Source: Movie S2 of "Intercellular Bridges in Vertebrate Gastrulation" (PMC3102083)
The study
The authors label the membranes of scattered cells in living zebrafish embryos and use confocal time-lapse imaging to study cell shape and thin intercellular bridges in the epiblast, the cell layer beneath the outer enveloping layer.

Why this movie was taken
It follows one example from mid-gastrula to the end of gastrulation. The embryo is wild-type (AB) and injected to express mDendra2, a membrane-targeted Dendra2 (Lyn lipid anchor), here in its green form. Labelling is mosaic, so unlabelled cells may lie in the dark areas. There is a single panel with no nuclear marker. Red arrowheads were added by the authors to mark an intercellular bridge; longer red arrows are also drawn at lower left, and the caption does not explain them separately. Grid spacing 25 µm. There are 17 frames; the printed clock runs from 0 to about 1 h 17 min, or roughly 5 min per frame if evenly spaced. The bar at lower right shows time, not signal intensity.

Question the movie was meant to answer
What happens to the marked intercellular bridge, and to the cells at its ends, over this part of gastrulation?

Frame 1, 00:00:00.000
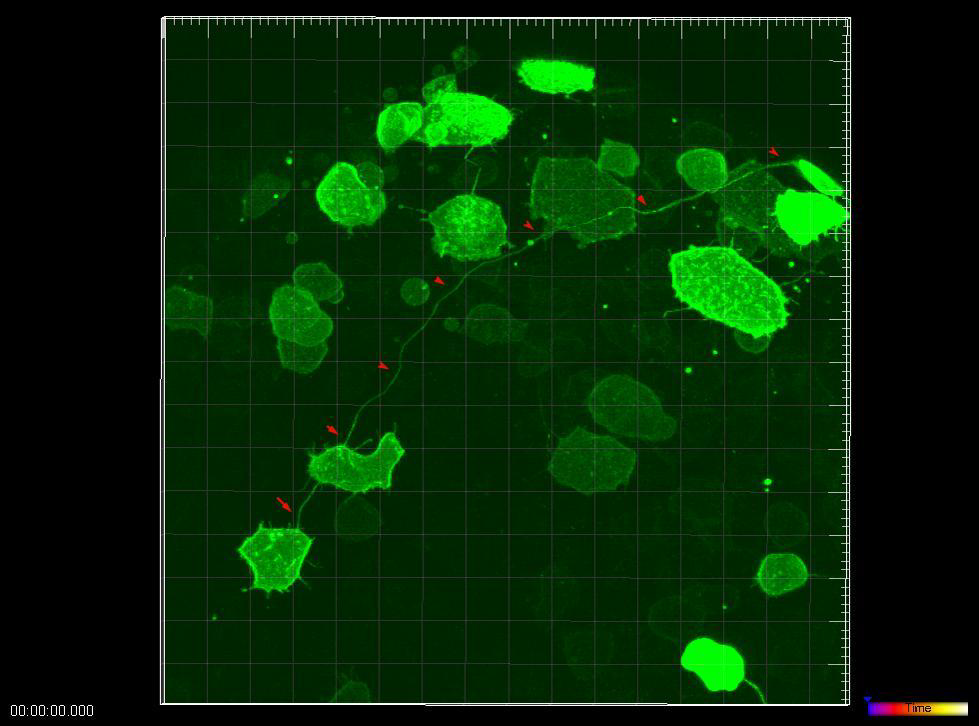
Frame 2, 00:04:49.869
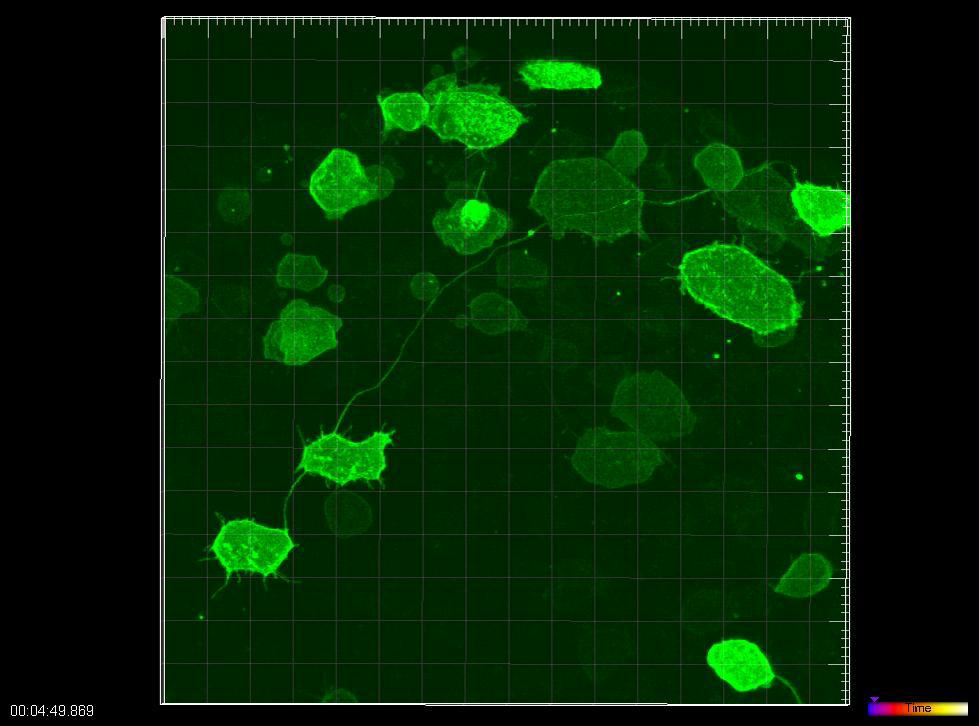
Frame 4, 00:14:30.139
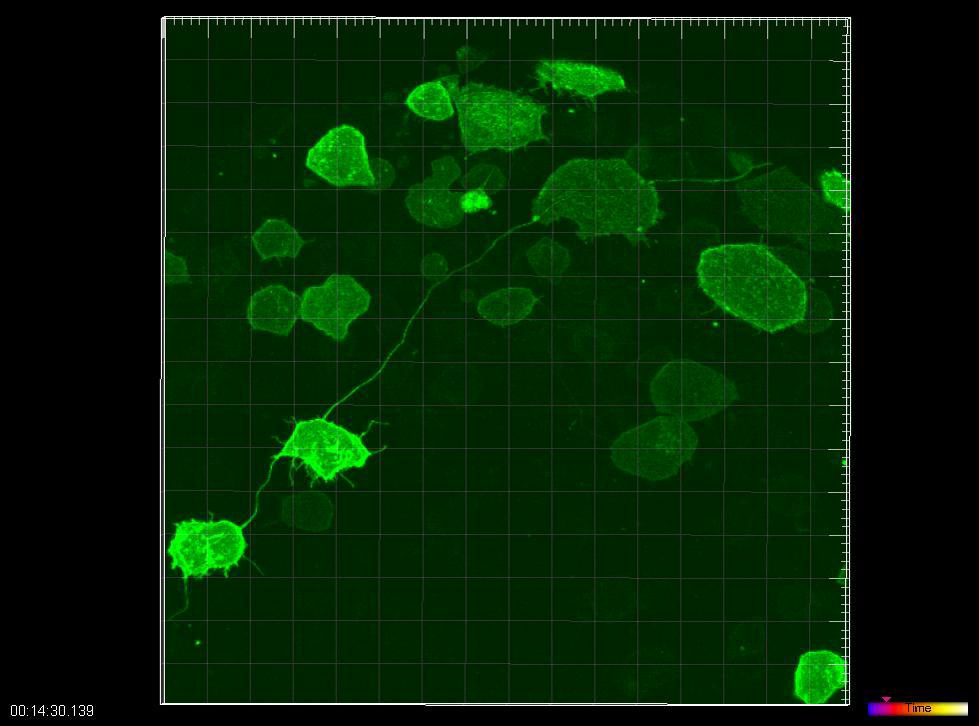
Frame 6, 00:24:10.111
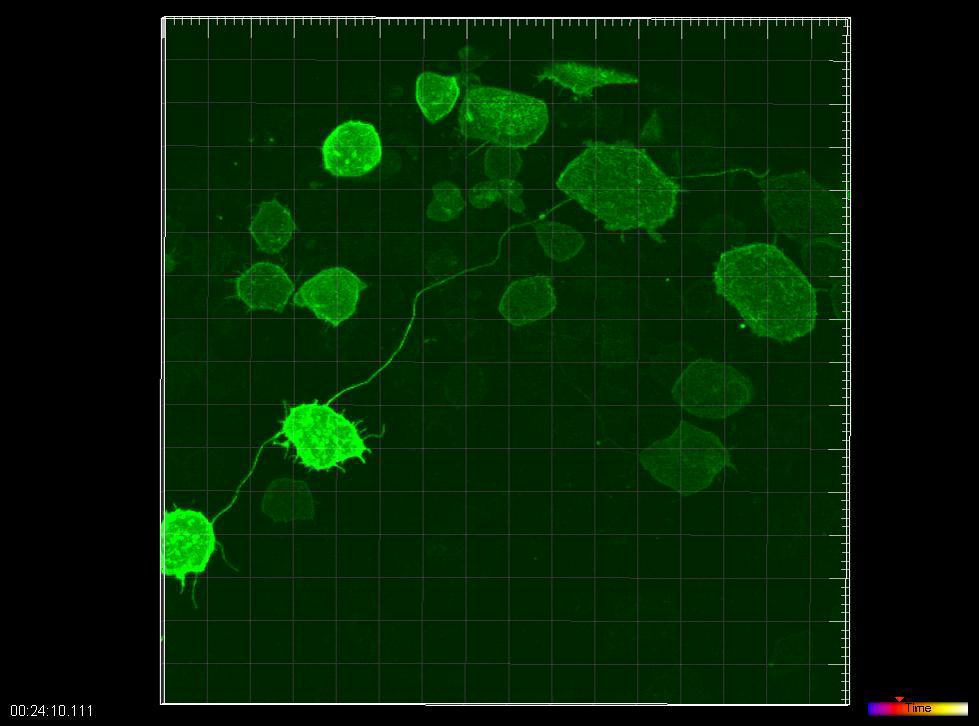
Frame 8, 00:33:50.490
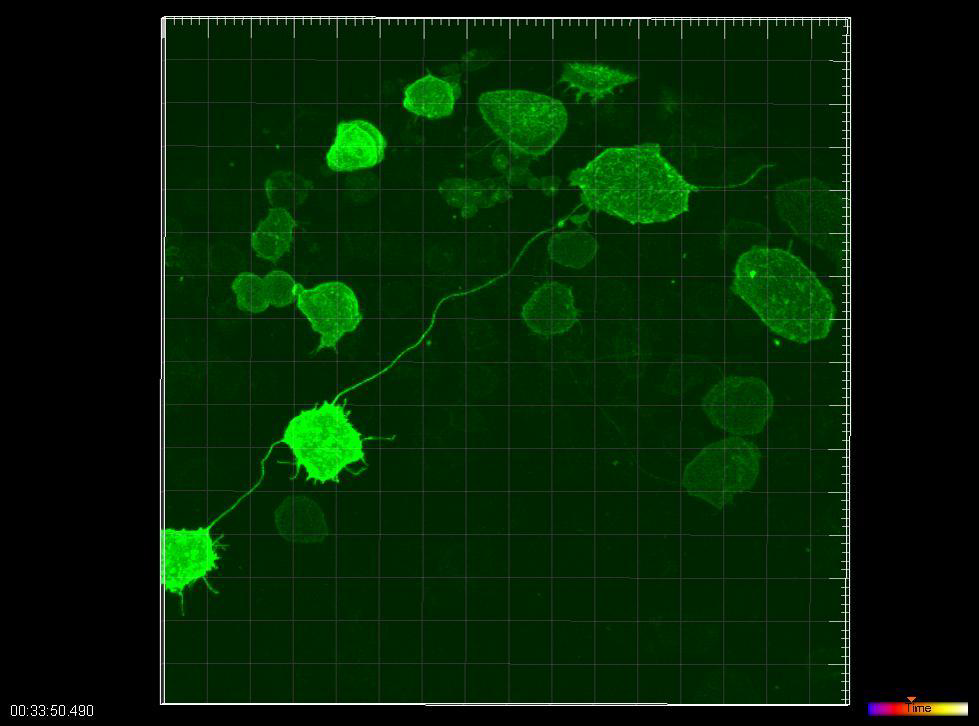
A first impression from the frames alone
Bridge-linked cells brighten strongly while a dim neighbour beside the chain stays dim. Seen: the broad cell begins as one of the dimmer cells and ends as one of the brightest. The crescent and partner cells also become saturated. The small dim cell that stays next to the short bridge barely changes, and cells on the far side stay dim or fade, so a uniform gain change does not explain it. Against a bridge-specific cause, the daughter pair and the round cell beside the long bridge also brighten without a visible link to the chain. Established: a review of this study reports photoconverted membrane Dendra moving along such bridges (PMC6997949). Inference: membrane equalisation along the chain, shared timing of expression in related cells, rounding that stacks more membrane per projected area, or a change in depth are all possible.

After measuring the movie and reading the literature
Chain cells brighten, but bridge role is unproven
All three cells in a row along a thin bridge brightened over 77 minutes, as did 2 of 12 other cells with no visible bridge to them, and a rough estimate says the bridge could have supplied only a small part of one cell's gain, so the cause remains untested.

The deciding tests are missing: no photoconversion of this chain, bridge cutting, depth-corrected stack or expression control is available. What follows is what one movie of one chain shows.

The brightening is real. All three chain cells rise (3 of 3). The broad cell changes most, from 43 to 172 grey levels, with its summed signal up 4.7-fold at nearly constant projected area. Crescent and partner rise at least 1.6-fold before the display clips them. The background stays flat and other cells fade, so this is not gain.

Brightening is not exclusive to the chain, but it is commoner there. Of 12 cells or groups with no visible link to it, 2 rise strongly: the dividing pair and a round cell. Ten do not. This contrast supports the first reader's description and counts against my reading, though it was counted after the fact and chain members may be kin. The dim neighbour beside the short link rises slightly, from 10 to 18.

Could the bridge supply the gain? From its brightness per length and the authors' transport speed in other bridges, about 6-14% of the broad cell's gain could arrive, or 4-25% under looser assumptions. This rough figure makes bridge supply an unlikely main cause for that cell. It says nothing about the crescent-partner link. The bridge also brightens in a gradient from the crescent, as transfer would predict.

Whether the broad cell is a bridge end cannot be told. A filament crosses its face measurably in frames 1-2, and the authors' first arrowheads run beyond it. Frames 3-6 give no such ridge; at the end the bridge meets a process on its left edge, and the far segment brightens with the cell, so it may be that cell's own.

I favour uneven mDendra2 accumulation from the mosaic plasmid, perhaps shared within clones (about 65%), with depth change the main alternative (about 18%) and bridge equalisation lower (about 8%). The broad cell's straight-line rise fits steady synthesis but would also fit steady delivery. All three causes are inference.

It did not repeat in 2 linked pairs from Movies S3 and S5, one near saturation and one fading overall.

Figure 2C-C' prints the start and end states without comment; Figure 3 shows transfer elsewhere. All figures and the one supplementary figure were opened. What is left as new is small: an unremarked rise in 3 chain cells and 2 of 12 others, cause untested.

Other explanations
Equalisation along the bridge as the main cause, about 8%. For: transfer of photoconverted mDendra2 in other pairs; 3/3 against 2/12; bridge brightness grades from about 530 to 250 units/px at frame 17. Against: capacity estimate for the broad cell; 0 of 2 repeats, weak controls. A minor share is not excluded.

Is the broad cell an end cell? Cannot tell. For crossing only: a ridge over its face exceeds four control lines in frames 1 and 2 (9.2 against at most 3.1; 3.2 against at most 2.0), and authors' frame-1 arrowheads run beyond it. Against: no ridge above controls in frames 3-6 (0 of 4); in frames 15-17 the bridge meets a tapered process at its left edge, where the authors' frame-14 and frame-17 arrowheads stop; the far segment brightens from 38 (frame 5) to 83 (frame 14) alongside the cell, so it could be this cell's own retracting process.

Depth or scattering, about 18%, possibly contributory. For: large top and right cells and superficial-looking debris fade as others rise. Against: the dim neighbour beside the short link gains only 8 levels, although that is 1.8-fold, so this is not strong. No depth data.

Rounding, about 4%: projected area nearly constant, height unseen. Gain change, about 1%: flat background, opposite trends. Residual about 4%. Shared clone timing is a version of the best explanation and could produce the enrichment; lineage is unseen.

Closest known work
Nearest opened: PMC3102083 (source, read). Same: this movie, bridge persistence, and photoconverted mDendra2 transfer in other pairs. Left as new: only that 3 of 3 chain cells and 2 of 12 others brighten here, unremarked in the paper.
PMC6997949 (review; passages opened): restates continuity by photoconversion; passages read say nothing of bulk brightening.
Not opened, search openings only: PMC8034978 (cytokinetic bridges in zebrafish surface epithelium); PMC3303793 (PhOTO Dendra2 line). Searches on mosaic reporter onset found no matching paper. That plasmid reporters accumulate unevenly is general knowledge, not tested here.

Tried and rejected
Gain change and repeated frames in the main movie: rejected. S5 contains repeats, skipped. A check missed the dim neighbour in frames 1-6; replaced by a check. A check's daughter reading at frame 14 fell between the two cells. Frame-1 automatic bridge path unreliable, so line density starts at frame 3. My first draft said unlinked cells brighten too without a count and that the filament seems to bypass the broad cell; the census (2 of 12) and ridge test (2 of 6 frames) made me narrow both. Far-segment length (139 px to 12 px, frames 1-14) used hand-placed ends, so I no longer claim a fixed tip. Diffusive flux was not computed formally.

